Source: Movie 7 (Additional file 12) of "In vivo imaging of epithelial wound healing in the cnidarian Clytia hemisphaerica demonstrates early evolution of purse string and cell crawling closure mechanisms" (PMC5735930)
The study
The authors film wounds in the outer epithelium of live 2–3 week old jellyfish and ask how the cells close them. The tissue is the exumbrella (upper surface of the bell): one layer of transparent, flat, roughly hexagonal cells about 50 µm across, lying on a basement membrane over the jelly (mesoglea). Wounds arose from handling the animal or from gentle abrasion with a drawn-out glass pipette; which was used here is not stated. Animals were relaxed in tricaine under a cover slip.

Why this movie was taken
It shows a small wound, to be compared with another filmed wound of about the same size and shape. No drug treatment is mentioned. It is a single panel of DIC microscopy, without fluorescent markers; cell outlines and nuclei are visible by DIC. Frames were taken every 12–13 s for about 10 min; no clock is printed, and the time since wounding is not given. Scale bar 50 µm.

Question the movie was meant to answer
How do the cells bordering a small wound behave over time, and what happens to the gap and the surrounding cells?

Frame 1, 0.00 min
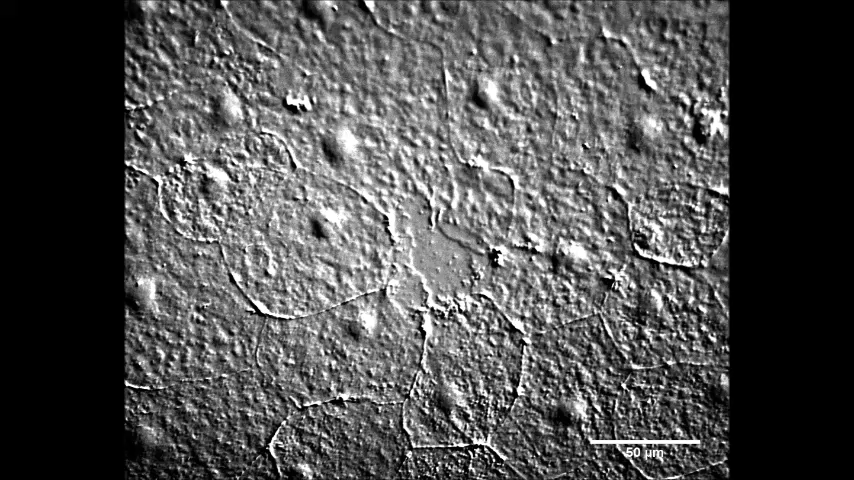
The exumbrella is a living sheet one cell thick: broad, flat epithelial cells, joined along their borders, seal the medusa's jelly from seawater and rest on a basement membrane. When the sheet is broken, the cells at the margin must cover the exposed matrix. In this and other epithelia they can do so by crawling, with actin-driven lamellipodia gripping the substrate, or by contracting an actomyosin cable along the wound edge like a purse string. The movie tests how marginal cells do this at a small gap, and whether cells behind them stretch, move or stay put.

At this point the wound is open. Several cells border a smooth, finely speckled patch of probably bare basement membrane, about 27 µm wide and 32 µm deep and so smaller than a typical cell, while the surrounding cells keep their granular cytoplasm, raised nuclei and largely continuous junctions. The margin is uneven. On some sides, thin, smooth, organelle-poor aprons lie between the granular cell bodies and the gap, probably lamellipodia already spread over the matrix, which would mean the response began before filming. Elsewhere the edge is ragged and lumpy, perhaps with remnants of damaged cells. One still frame cannot show whether these edges are advancing, and DIC cannot reveal whether an actin cable is present.

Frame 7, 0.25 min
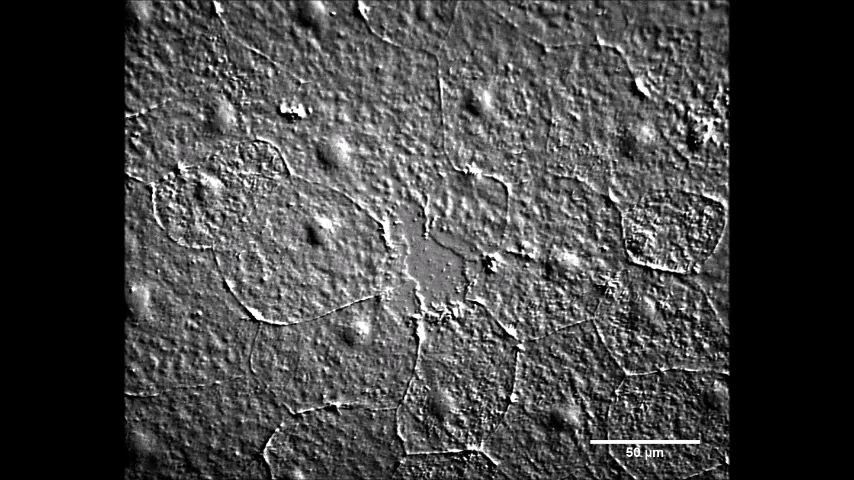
The marginal cells have begun to creep over the exposed matrix, though by only about half a micrometre per front in these first 15 seconds. Gap, nuclei and distant junctions all shift together by about 4 µm, and so do the tiny specks on the floor of the gap, so the jelly itself moved under the cover slip; this is not cells streaming toward the wound. Measured against those specks, the left, right and upper-right aprons have each moved slightly inward and the patch is about 1 µm narrower. That is close to the limit of what one step can show.

The upper-right apron keeps a smooth, sharply defined front, as expected of a flattened lamellipodium. A fine line now leaves the outer corner of that front, where it meets the right-hand cell, and a faint line also crosses the left apron. Neighbouring cells are thus probably spreading side by side and keeping contact as they go, although a small focus change could also have revealed the lines.

The cells behind the margin keep their shapes, with no sign yet of tissue-wide stretching.

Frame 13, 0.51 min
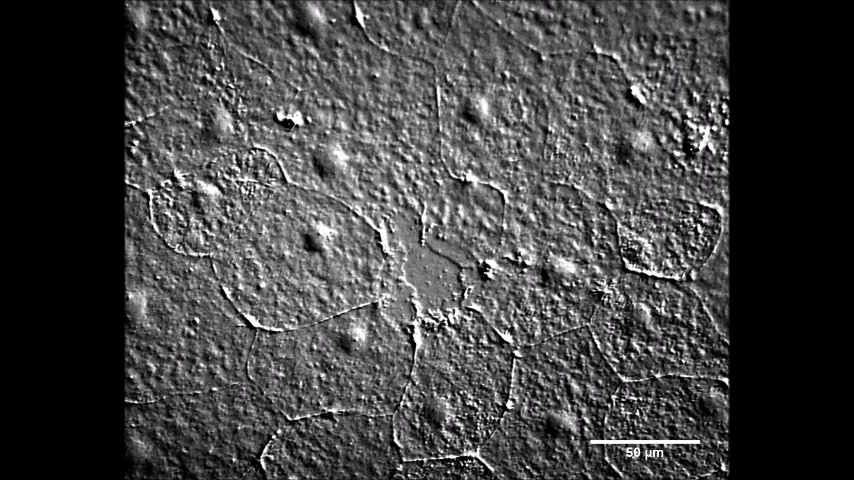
The marginal cells advance very slightly again, by about 0.3 µm at each front, so the wound is barely smaller than it was 15 seconds ago. Gap floor, nuclei and distant junctions shift together by about 3.6 µm as the jelly carries the sheet. Once that is allowed for, the left, right and upper-right fronts have all moved in the same inward direction as before. No single step is convincing, but two in a row on three sides point to slow lamellipodial extension rather than drift or focus, which would not move opposing fronts toward each other.

The ragged lower margin stays lumpy and shows no clear advance. The boundary extension through the left apron is now faint, so it remains weak evidence that neighbours spread while keeping contact.

Cells behind the margin keep their shapes and junctions. The edge stays angular and has not rounded, so there is no sign yet of a strong purse-string contraction.

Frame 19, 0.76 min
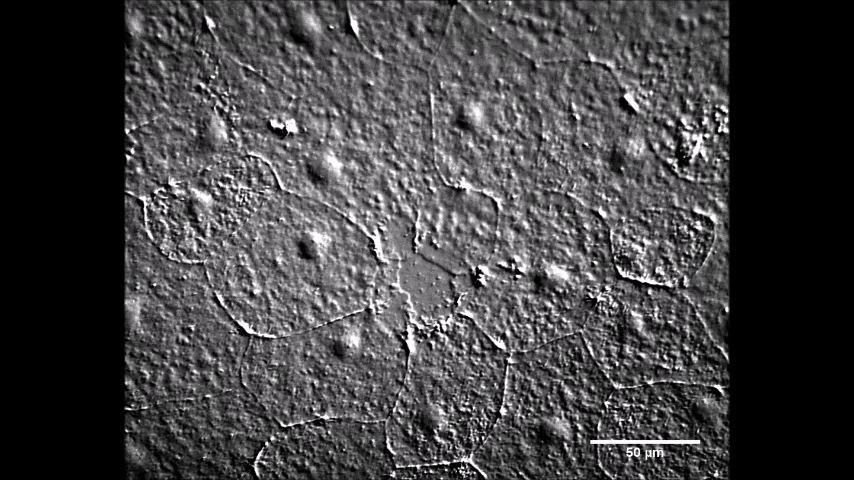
The marginal cells are closing the wound by crawling: this interval the left front advances about 1 µm and the right and upper-right fronts about 0.6 µm each, so the patch narrows from roughly 25 to 24 µm. The whole sheet shifts by about 4.4 µm, but the specks on the gap floor travel with the distant tissue, so the basement membrane provides a fixed reference over which the thin fronts can be seen to slide. The advance is steady across three steps and comes from several cells at once, as expected of lamellipodia that still have free matrix ahead of them.

The fine boundary crossing the left apron is visible again at the same site, which makes a real contact between two spreading neighbours more likely. Focus has changed too, however, since a border around a distant granular cell also sharpened.

The lower margin remains lumpy and the outline angular, so an edge-wide contraction is not evident.

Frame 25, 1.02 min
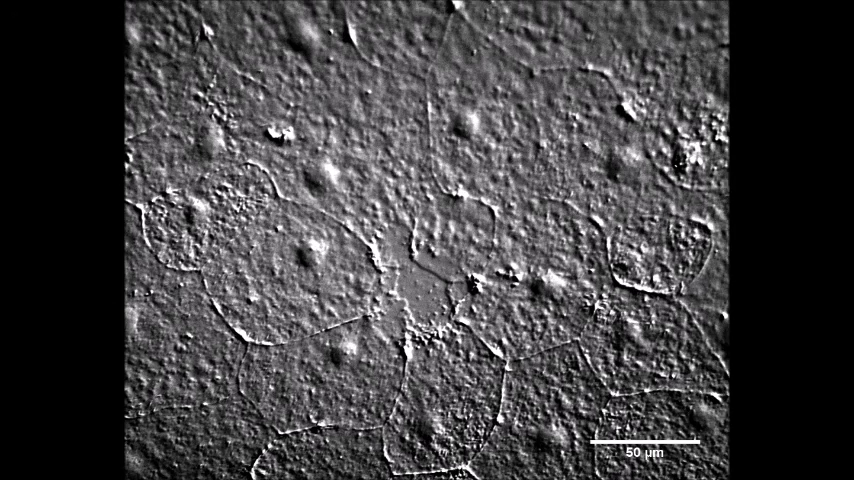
The marginal cells keep crawling inward from several sides, the right front by about 0.8 µm and the left and upper-right fronts by 0.3–0.5 µm, so the gap narrows by about another micrometre. Nuclei, distant junctions and gap floor shift together by roughly 4 µm, the jelly moving beneath the sheet, while the fronts slide over the specks on that floor.

The upper-right cell's smooth front now meets the right-hand cell's front at a sharp corner, from which a fine line runs back toward the lumpy material at the edge. As the corner moves inward, the line behind it grows longer. This is probably the contact between two lamellipodia being laid down as they advance side by side, a first sign of neighbours zippering together; sharper focus also helps to show it.

The lower margin stays ragged, and cells behind it keep their shapes. A new line within a distant granular cell, with its upper border fading, is most simply a focus change, not a wound response.

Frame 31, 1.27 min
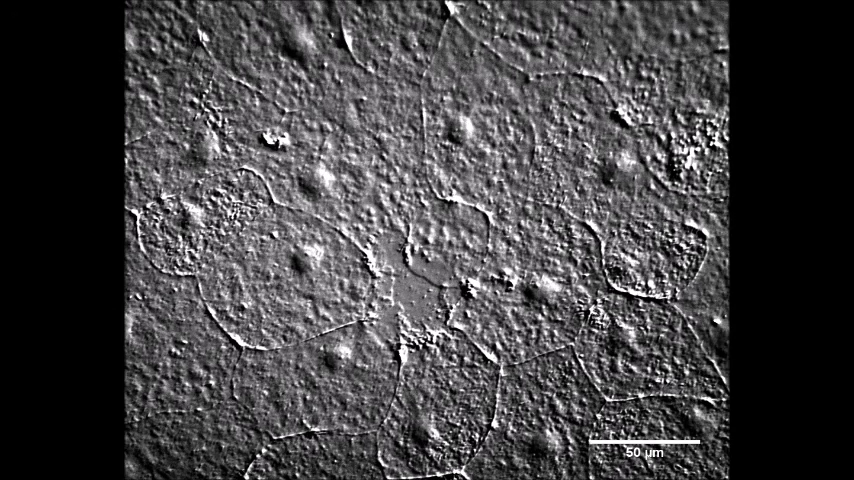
The marginal cells have now covered about a quarter of the matrix that was bare at the start: the patch has gone from roughly 640 to 475 µm² in 1.27 minutes. In this step each front moves about 0.6 µm, close to its average of roughly 2 µm per minute, which fits lamellipodial crawling at an even pace. The sheet is carried about 3.5 µm, with the specks on the gap floor again serving as the fixed reference.

The upper-right cell stays joined to its neighbour as it spreads. Its right-hand junction can be followed further toward the lumpy material at the wound edge; focus has moved, so part of that was revealed, but the contact line behind the advancing corner is also longer than before. The region outlined is small and shows no obvious nucleus; it could be a lobe of a larger cell.

The cells behind are being brought along. Nuclei on either side of the wound have come about 3 µm closer since the start, too gradually to notice in any one step, so the crawling margins probably pull their cell bodies forward.

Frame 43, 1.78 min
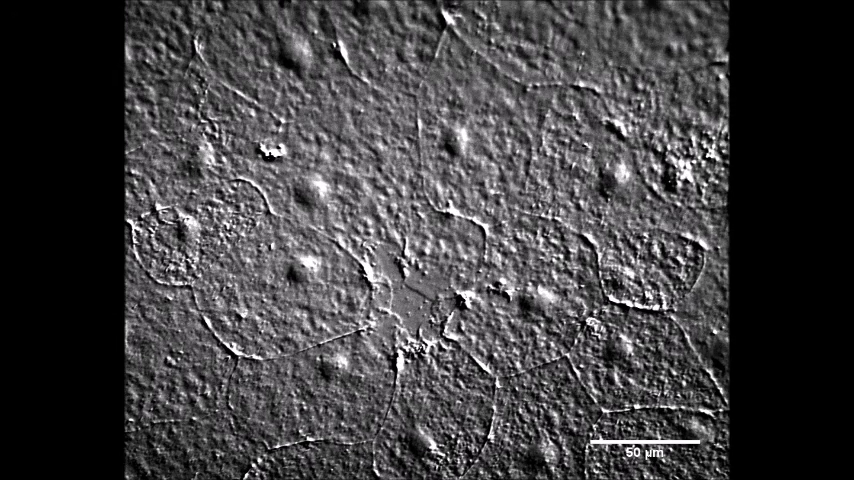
The marginal cells continue to crawl in from all sides, now a little faster: over these 30 seconds the left front advances about 1.4 µm, the upper-right front 1.6 µm and the right front 2 µm, narrowing the gap from about 21.5 to 18 µm. The sheet drifts about 5 µm with the jelly, but the fronts move over specks that stay put on the gap floor, so this is spreading and not drift.

The lower margin joins in. A thin spike now projects from its lumpy edge into the gap, which suggests that even the ragged side can form small protrusions. The ruffled fringe inside the right-hand edge is that cell's own advancing apron.

The edge stays angular, with each cell's front keeping its own straight or ruffled shape, rather than rounding as a contracting cable would make it. Flanking nuclei hardly change their spacing in this interval, so nearly all the closure here comes from the thin edges.

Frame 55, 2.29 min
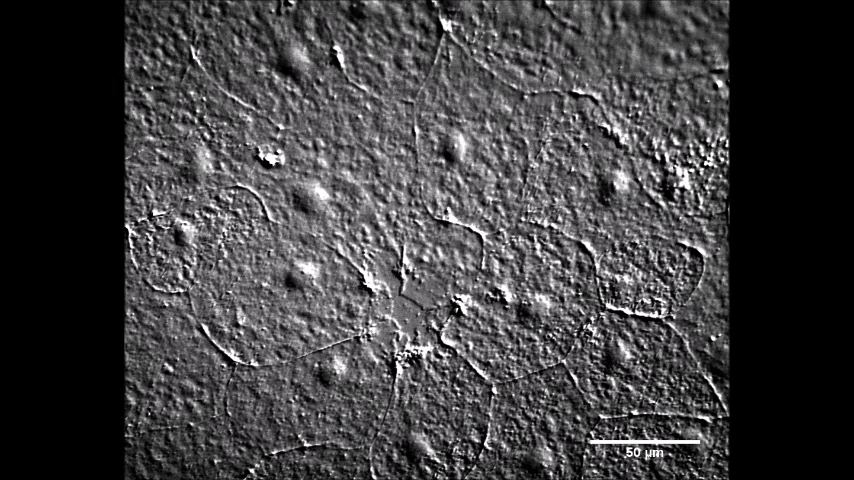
The marginal cells keep their fronts moving at about 3 µm per minute, and the bare patch is now about 260 µm², less than half its starting area. The left, right and upper-right fronts each advance about 1.5 µm over these 30 seconds, once the roughly 3 µm carriage of the sheet is allowed for. The upper-right front stays thin, straight and sharply cornered while it moves, as expected of a lamellipodium spreading over the matrix; a strong edge-wide contraction would be expected to round it.

At that cell's left-hand corner, the border running back from the front has lengthened as the corner advanced, so the cell is probably adding contact with its upper neighbour behind the moving edge. The same is happening at its right-hand corner. The wound therefore shrinks partly by fronts advancing and partly by neighbours closing up along their sides.

Nuclei on either side come less than a micrometre closer in this interval. Crisper, comb-like texture along intact borders farther off most likely reflects focus.

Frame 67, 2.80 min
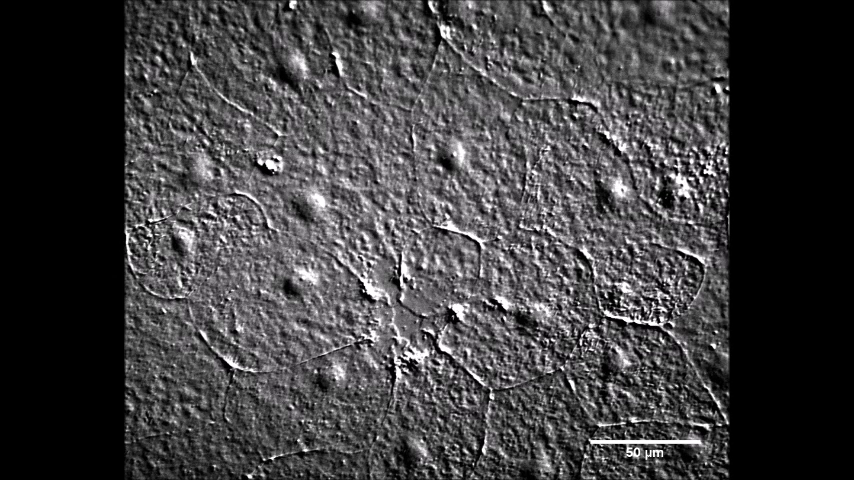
The marginal cells close the gap further, from about 15 to 12 µm between the left and right fronts. Each of those two advances about 1.5 µm and the upper-right front about 1 µm once the roughly 3.5 µm carriage of the sheet is allowed for, so none of the fronts has paused. The thin irregular fringe on the lower gap-facing side of the right-hand cell belongs to this advance and is probably a short lamellipodial protrusion.

The left apron and the upper-right cell's corner are now only a few micrometres apart, so opposing lamellipodia are close to touching while bare matrix remains below them.

The upper-right cell's left junction curves round to meet its upper border, enclosing it almost completely. It is therefore more likely a small, separate cell than a lobe of a larger one, although I still see no clear nucleus. Flanking nuclei keep their spacing in this interval.

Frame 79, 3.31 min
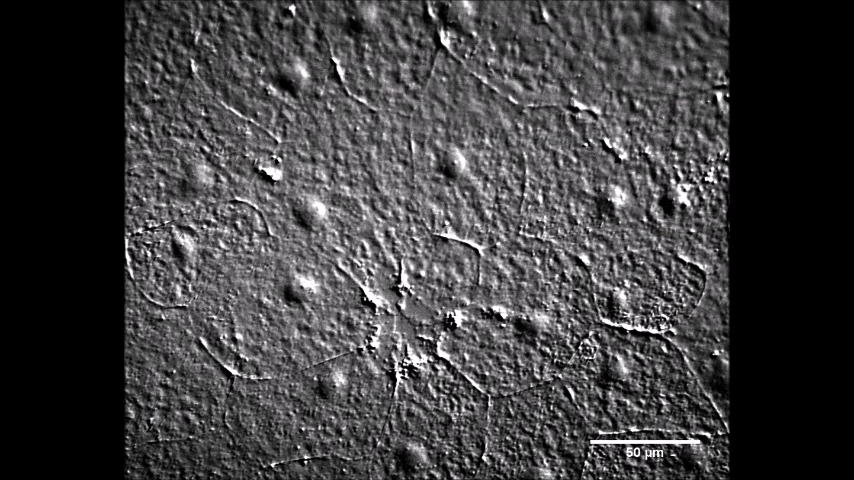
The marginal cells have now covered about four fifths of the matrix that was bare at the start, leaving a narrow wedge of roughly 125 µm². The upper-right cell's front moves another 1.4 µm in these 30 seconds; its line loses contrast as focus shifts but can be followed without a break, so the lamellipodium has neither stopped nor retracted. The left front, which has less room ahead, advances only about 0.4 µm, and the lower margin pushes thin points upward into the gap.

The thicker, granular parts of the margin are following. The lumps on the left have become beaded and sit slightly inward, and those on the right have moved about 1–2 µm in the same sense. The cell bodies behind these edges are probably being drawn forward by their own spreading fronts, though some lumps could be remnants of damaged cells carried along.

The comb-like texture on an intact border farther off now shows as a single line, which reflects focus; its two appearances may be different depths of one junction. Flanking nuclei move together by well under a micrometre.

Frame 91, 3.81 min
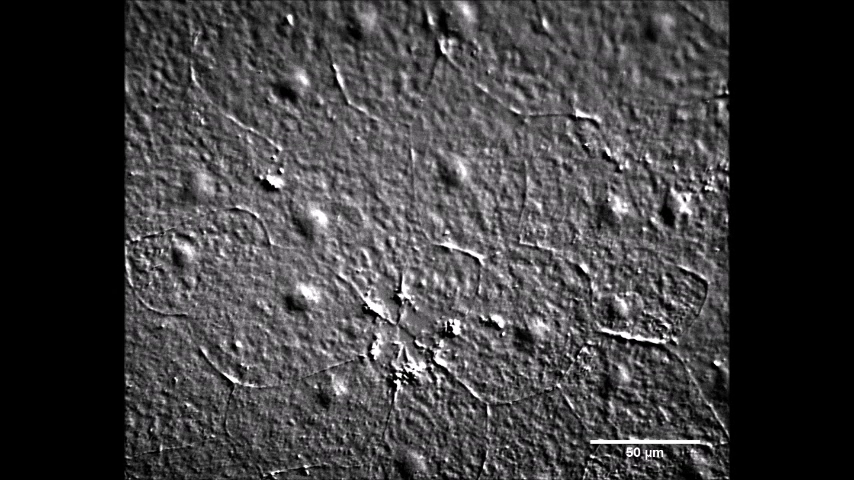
The marginal cells' lamellipodia meet. The left front and the upper-right cell's front, which have been approaching from opposite sides, touch in the upper part of the former gap by about 3.8 minutes. The lines that converge there are these two fronts and the contact between the upper-right cell and its upper neighbour. Because the upper-right front has travelled steadily to this point, another 1.6 µm in the last 30 seconds, the join is a real encounter and not simply revealed by focus.

Thin, tent-like edges also rise from the lower margin toward the same place. Only a sliver of bare matrix, roughly 45 µm², remains below the join, between the upper-right front, the right-hand cell and those tents. The smooth area to the right of the join, beside the lumps, lies behind the upper-right front and is that cell's thin lamellipodium.

The granular margins keep moving in behind their fronts, with lumps on opposite sides closing by 1–2 µm and flanking nuclei by about 1 µm, so crawling still brings the cell bodies slowly forward.

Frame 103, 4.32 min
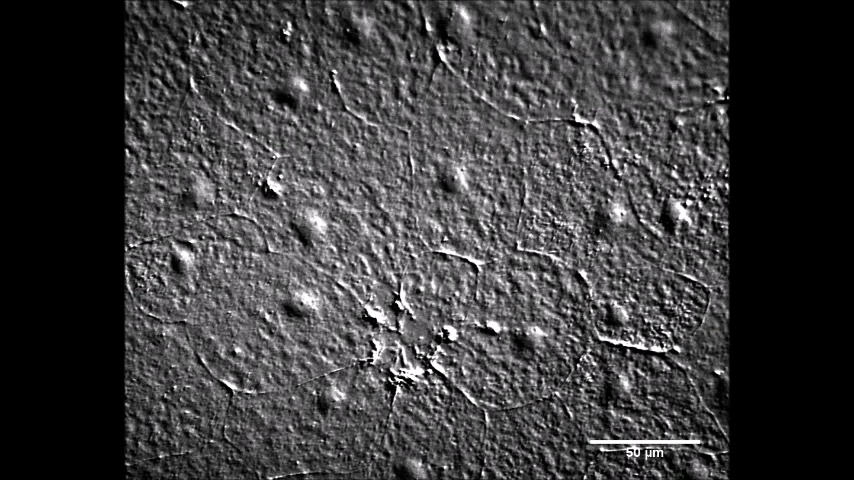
The marginal cells extend the contact they have made and close over most of the sliver that was left. The upper-right cell's front moves a further 1.5 µm or so toward the tents rising from the lower margin, and the seam it forms with the left apron lengthens downward from the first meeting point. By the end, little if any smooth bare matrix can be seen below the front. The smooth area just right of the seam persists because it is the upper-right cell's flattened lamellipodium.

The thicker margins do not pause. With the 3 µm carriage of the sheet allowed for, the upper-left and right-hand lumps come about 2 µm closer, as do the upper and lower lumps, and flanking nuclei by nearly 1 µm. Whether spreading edges or contraction does this cannot be told from DIC, since both could act together at this stage.

A focus shift at the end reveals the small upper-right cell's left border running down to the upper lumps and a faint line linking the two right-hand lumps, so those lumps may sit where junctions reach the wound.

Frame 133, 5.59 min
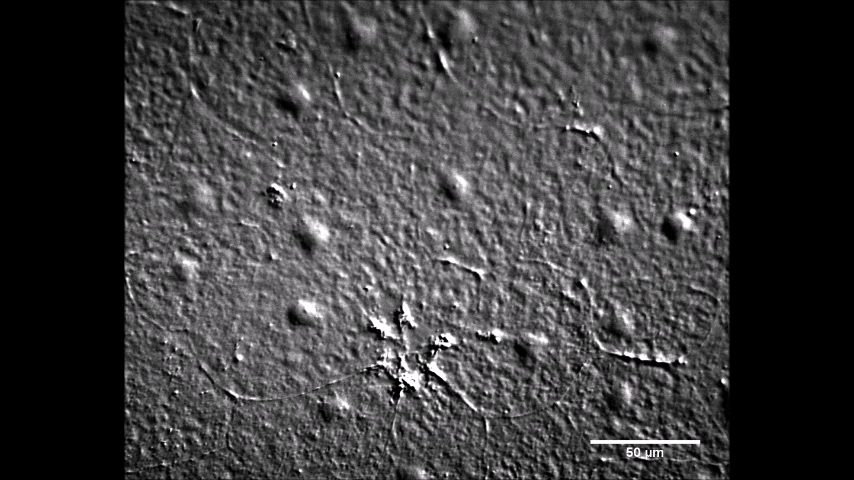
The marginal cells now gather their thick edges over the place where the lamellipodia met. The seam descending from the upper lumps reaches the lower margin by about 4.8 minutes, so opposing edges are in contact along most of the old gap, and the ring of lumps draws in to a compact star. Over these 1.3 minutes the upper-left and right-hand lumps come from about 34 to 30 µm apart and the upper and lower lumps from 32 to 29 µm, roughly 3 µm per minute and much the same pace as before contact. The right-hand lump also moves about 2 µm away from its neighbour on the same junction, so the margin there is being stretched toward the wound.

The smooth area beside the seam, the upper-right cell's lamellipodium, shrinks as the lumps close on it. Touching lamellipodia may be shortening and pulling the margins in, or an actomyosin cable at their base may be contracting; DIC cannot separate these.

Flanking nuclei come less than a micrometre closer, so it is now mainly the margins that move. The sheet slips back once by about 4 µm, without changing these spacings. Fading and beading of distant borders reflect focus.

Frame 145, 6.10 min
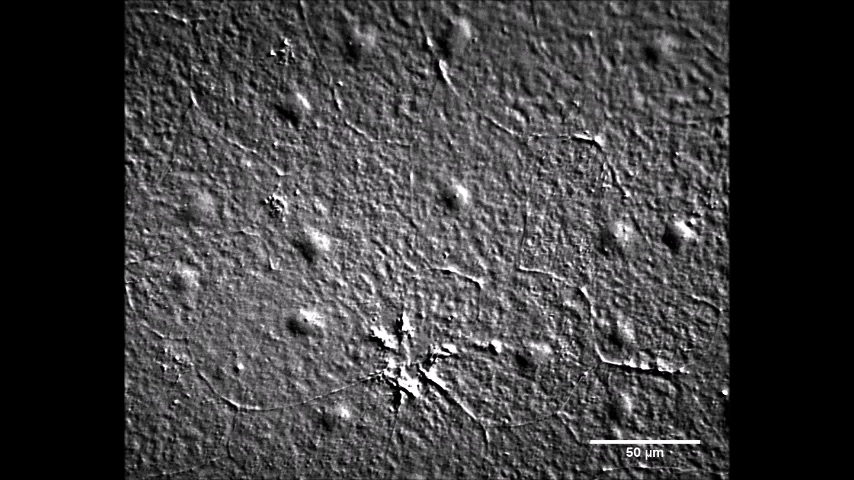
The marginal cells are still drawing their edges together, unevenly from side to side. The whole sheet is carried about 4 µm. Beyond that, the left and lower-right margins close on one another by about 2 µm, and the upper and lower lumps by about 1.6 µm, while the upper-left and right-hand lumps hardly change. The descending seam persists, flanked by narrow smooth strips. The larger of these lies where the upper-right cell's lamellipodium had spread, so the strips are more likely thin cell than bare matrix, though DIC cannot prove that the matrix is fully covered.

The lumps now look drawn out along the junctions that radiate from the closing point, so neighbouring cells probably still adhere to one another as their corners converge. This makes thickened, folded cell margin a better explanation for most lumps than damaged-cell remnants. Shortening of the joined lamellipodia could gather the margin this way, and so could a cable.

Nuclei nearby keep their spacing, so the cell bodies barely follow in this interval. The borders that appear in distant cells at the end reflect refocusing, which also sharpens the star.

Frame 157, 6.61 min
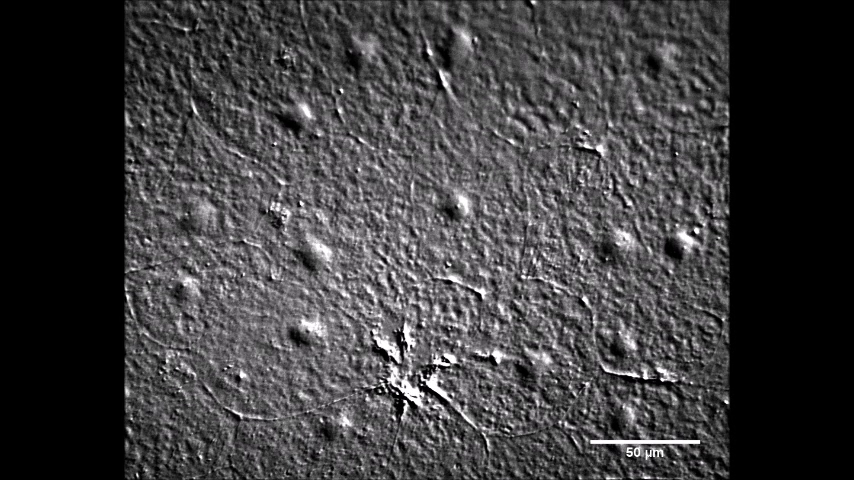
The marginal cells keep gathering their joined corners at about 2.5 µm per minute. Beyond the roughly 4.4 µm carriage of the whole sheet, the upper-left and right-hand lumps close on one another by about 1.2 µm in these 30 seconds, the upper and lower lumps by 1.3 µm and the two upper lumps by 1.2 µm. Sides that hardly changed in the previous half-minute now move, so the pull is uneven from place to place while the star as a whole contracts at a similar rate. The lower-right arm now comes close to the lower lumps, but focus jumps at the very end of the interval, so that contact is tentative.

The seam grows fainter without visibly splitting, and the smooth strips beside it persist, probably as thin lamellipodia that have not yet been gathered in.

Nuclei nearby keep their spacing to within about half a micrometre, so the movement remains confined mainly to the margins. The borders that appear or fade in distant cells reflect focus.

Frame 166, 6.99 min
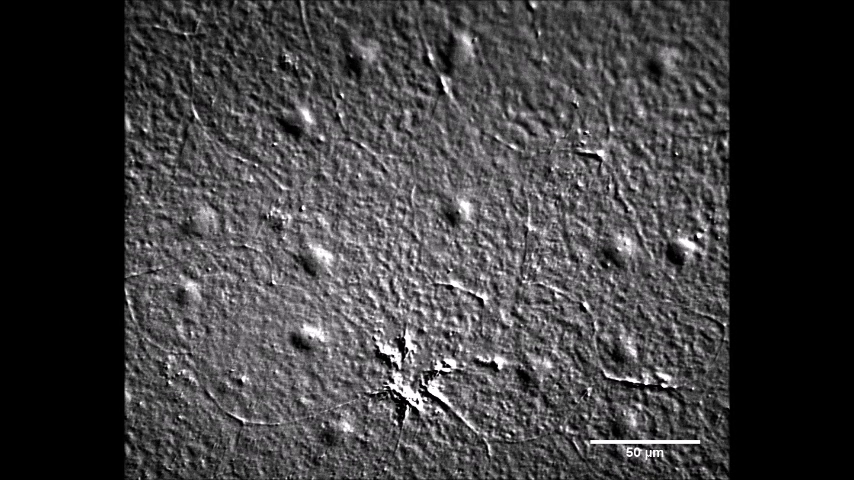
The marginal cells draw together only slightly over this short interval, as would be expected from their pace so far. The nuclei and wound margins are carried about 2 µm with the jelly. Beyond that, the upper-left and right-hand arms keep their separation to within 0.2 µm, the upper and lower lumps close by about 0.5 µm, and the left and lower-right margins by up to 1 µm. The two upper lumps seem more merged at their base. Those neighbouring cell corners are probably still compacting, although a focus change also thickens their outlines.

The lower-right arm does not quite join the lower lumps: a narrow groove still lies between them after refocusing, so near-contact there is not confirmed. Narrow smooth strips also remain near the centre, most likely thin lamellipodium.

The interval is too short to tell a real slowing from the usual unevenness of the gathering. Nearby nuclei move by well under a micrometre, so the surrounding cells neither lurch inward nor visibly spring back.

